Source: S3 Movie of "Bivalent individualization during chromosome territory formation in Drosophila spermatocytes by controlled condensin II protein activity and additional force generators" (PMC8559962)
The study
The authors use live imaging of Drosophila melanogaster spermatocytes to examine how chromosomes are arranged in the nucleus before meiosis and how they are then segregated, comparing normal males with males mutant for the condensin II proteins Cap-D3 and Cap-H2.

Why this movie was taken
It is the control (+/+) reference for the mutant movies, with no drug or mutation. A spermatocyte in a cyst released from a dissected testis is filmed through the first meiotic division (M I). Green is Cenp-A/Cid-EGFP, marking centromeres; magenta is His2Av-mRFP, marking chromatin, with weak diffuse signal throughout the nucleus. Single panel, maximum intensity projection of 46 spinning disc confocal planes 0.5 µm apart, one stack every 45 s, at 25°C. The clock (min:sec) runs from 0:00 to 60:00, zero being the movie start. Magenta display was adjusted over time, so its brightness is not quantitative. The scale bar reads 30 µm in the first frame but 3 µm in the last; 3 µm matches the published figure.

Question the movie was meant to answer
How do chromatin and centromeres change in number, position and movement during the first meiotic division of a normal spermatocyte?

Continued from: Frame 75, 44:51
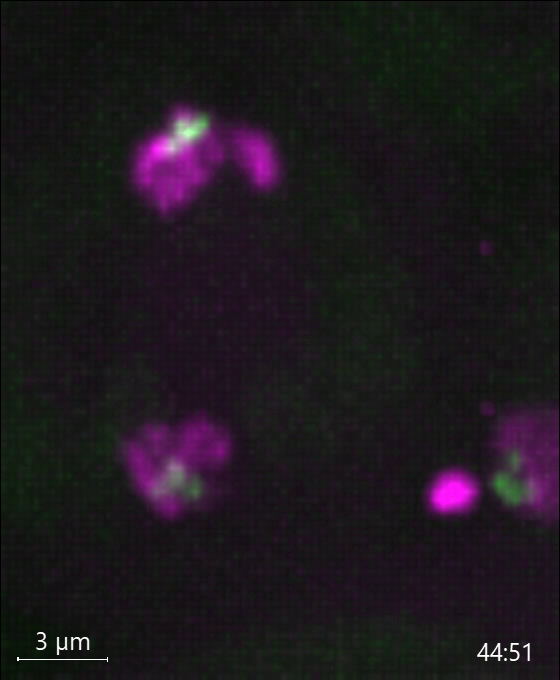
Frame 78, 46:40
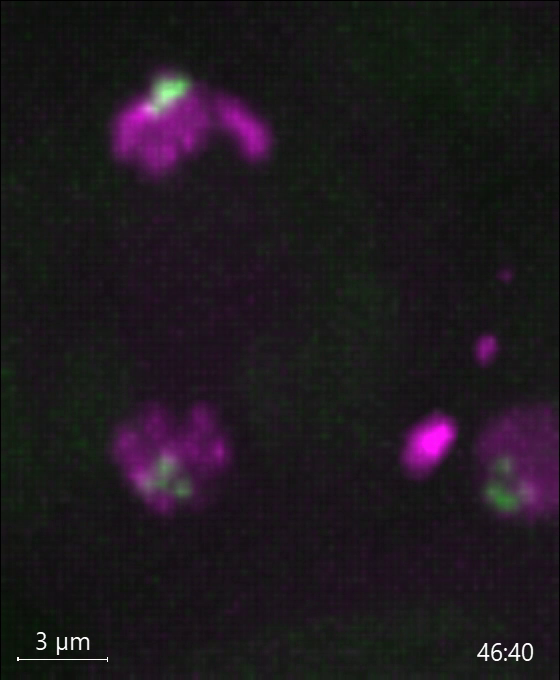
Late anaphase I is still advancing slowly, and the spindle is probably still elongating. The outermost Cenp-A signals separate by about another 1 µm, to roughly 13 µm, at much the same rate of about 0.6 µm/min. The gap between chromatin sets widens to about 7.4 µm with no bridge. The set with the presumed sex chromosome covers most of this distance.

The two sets now differ more. In this one, Cenp-A stays in a tight polar cap while the autosomal chromatin broadens behind it. The presumed sex chromosome slims and slants from near that cap, its poleward end almost touching the autosomes, which strengthens the trailing-arm reading. In the other set, the Cenp-A cluster loosens into several spots across about 1.2 µm and its chromatin looks dimmer and grainier. Pulling may be easing there as telophase approaches, but a turn in depth could also spread the spots, so they do not show sister separation.

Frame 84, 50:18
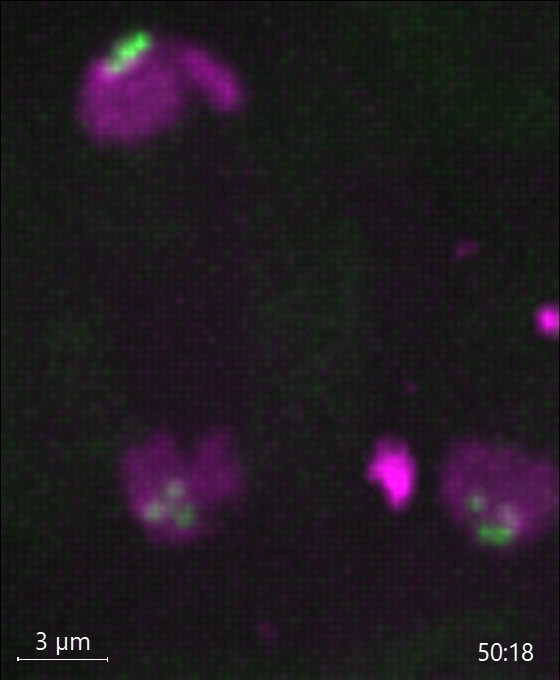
The spermatocyte is passing from late anaphase I toward telophase: the spindle probably keeps elongating while the chromosome sets lose their compact form. The Cenp-A clusters separate steadily from about 13 to 15 µm, still near 0.6 µm/min, and the chromatin-free gap widens to about 9.5 µm without a bridge.

Within each set, His2Av becomes smoother, and its peak dims by up to a fifth while its area grows and its total stays nearly constant. The chromatin is therefore spreading out, which supports early decondensation. No nuclear boundary is resolvable yet. The cytoplasm, faintly visible as background in the Cenp-A channel, closes in along the sides of the dark spindle region. Mitochondria line the meiotic spindle in other work (PMC8870657), but nothing labels them here.

The presumed X arm now joins the autosomes at its poleward end, which further supports an arm trailing from the centromere cluster. In the opposite set, a cleft sets apart a smaller lobe, more likely an autosomal arm than Y, which carries little His2Av. Cenp-A there still forms about three spots within 1 µm, so the loosening I described has not progressed.

A neighbouring chromosome set looks similarly smooth, with Cenp-A on one side, consistent with near-synchronous division in the cyst.

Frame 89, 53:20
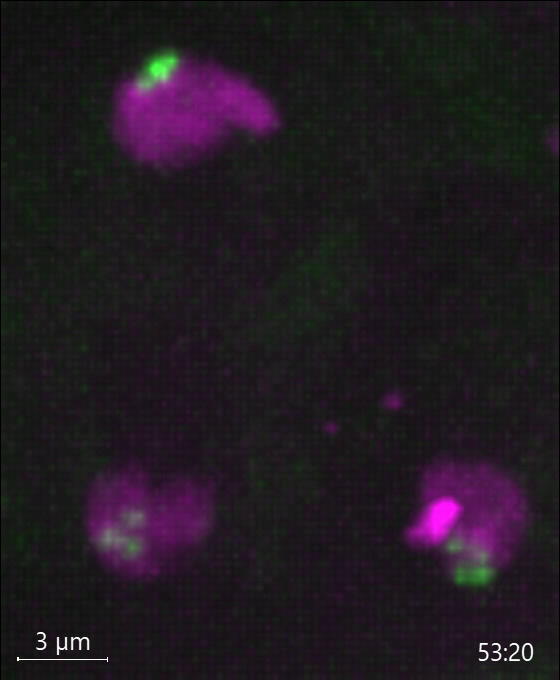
The spermatocyte is now in telophase I, and cytokinesis is probably starting. The Cenp-A clusters separate only from about 15.1 to 15.5 µm in three minutes, roughly 0.1 µm/min against 0.6 before, so elongation nearly pauses. Meanwhile cytoplasm, faintly visible as background in the Cenp-A channel, fills the dark spindle region midway between the sets, and the cell edge there begins to move inward. This fits early furrow ingression, although no membrane or contractile ring is labelled. The axis joining the sets pivots by about 10°, perhaps as the spindle or the whole cell turns.

Within each set, chromosomes are coalescing. The presumed X arm merges broadly with the autosomes, leaving only a blunt projection, and the cleft in the opposite set becomes shallower. Decondensation or reassembly into one nucleus could explain this; His2Av does not clearly dim further, and no nuclear boundary is visible. Centromere arrangement persists, with a polar cap in one set and about three spots in the other, so no sister separation is evident.

The neighbouring set rounds up similarly, its Cenp-A staying on one side. A bright His2Av-channel body outside the nuclei ends up over it, probably only by overlap in projection.

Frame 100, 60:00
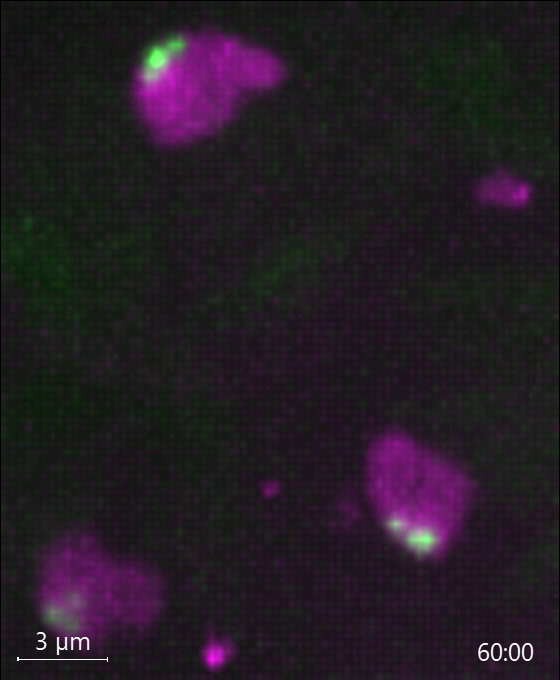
The spermatocyte is dividing in two: as telophase I proceeds, the cell narrows between the homolog sets. Faint cytoplasmic background in the Cenp-A channel shows the cell edge at the equator moving from about 7 to 4 µm from the line joining the sets, and the remaining cytoplasm funnels through this waist. A cleavage furrow explains this best, although no membrane marker proves it. In other work, fly spermatocytes furrow but stay joined by ring canals (PMC8870657).

The Cenp-A clusters separate from about 15.4 to 18.8 µm at roughly 0.5 µm/min, so my view that elongation had almost finished was wrong. Because this coincides with the narrowing, the parting daughter cells may be carrying the sets, with or without further spindle elongation.

Each set still does not form a round nucleus. The presumed X arm persists as a blunt lobe, and the opposite set remains bilobed. With no clear His2Av dimming and no visible nuclear boundary, further decondensation and envelope assembly remain unproven. Cenp-A stays in its polar cap, and in the opposite set it ends near the outward-facing edge. The neighbouring set briefly resolves about four spots, matching four chromosomes with sister centromeres together, before they cluster into two.

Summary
Fly spermatocytes hold homologs together without crossovers, by conjunction proteins known from other work, so spindle microtubules can pull partner centromeres toward opposite poles. At 0:00 this cell has three soft chromatin territories and eight Cenp-A spots, fitting eight chromosomes with unresolved sister centromeres. Nucleoplasmic His2Av is half lost by 1:49 and nearly gone by about 4:00, while chromatin condenses, so the nuclear barrier opens. The bivalents drift gently until about 10:18, then jump, swing and travel up to 5 µm, as expected once microtubules capture kinetochores. XY aligns last; all share one axis by 24:51 and hold it, with some sliding, until about 36:00. Homologs then separate, peaking near 2.3 µm/min at about 40:00. Centromeres lead, arms trail, and the presumed X arm lags and then catches up. Chromatin spreads from about 43:00. From about 51:00 the cell narrows between the sets, which probably marks cytokinesis, and they are nearly 19 µm apart by 60:00. The spindle, envelope and membrane are unlabelled, so their roles are inferred.

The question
The movie answers this clearly for chromatin and overall centromere movement, and partly for individual chromosomes. Three territories become compact bivalents (0:00 to 3:02), move actively (from 10:18), gather on one axis (24:51 to 32:44) and divide into two sets (38:48 to 43:02) that later smooth into single, lobed masses (60:00). Eight Cenp-A spots are countable at 0:00, and at 37:35 four move toward each pole, a 4:4 segregation; later spots merge. No sister centromeres visibly split, and no bridge appears between the sets. The X and Y centromeres can be told apart with fair confidence, because Y is reported to have bright Cenp-A and little His2Av (PMC5957430). Chromosome 2 is not securely told from 3, the fourths are probable, and projection hides depth. Every fifth image is a repeat, so rates are best taken over the 45 s stack interval.

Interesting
1. Autosomal centromere spacing falls from 4 to 4.5 µm at breakdown to about 2.2 µm at metaphase. In other work spacing falls as bivalents condense, yet at metaphase it stays about twice that seen without the kinetochore protein Spc105 (PMC5957430). Condensation may therefore shorten the bivalents while modest tension persists. I am moderately sure, because tilt affects projected distances. Three-dimensional tracking, plus laser cutting of kinetochore fibres, would test it.

2. The XY bivalent is last to align: its centromere axis lies across the others until 18:47 and turns into line by about 23:38. Its bright mass hangs beside that axis and lags in anaphase, as expected for the X arm, so the lag need not mean delayed unpairing. I am sure of the movements and fairly sure of the identity. X- and Y-specific labels in many cells would test whether XY is usually last.

3. The sets separate in phases: a peak near 2.3 µm/min, about 1.2 µm/min from 40:00 to 43:30, about 0.6 until 50:18, a near-pause to 53:20, then about 0.5. The last phase coincides with narrowing of the cell, so furrowing and the parting daughter cells may replace spindle elongation. I am sure of the rate changes in projection only. Pole and membrane markers, with cytokinesis blocked, would separate these causes.

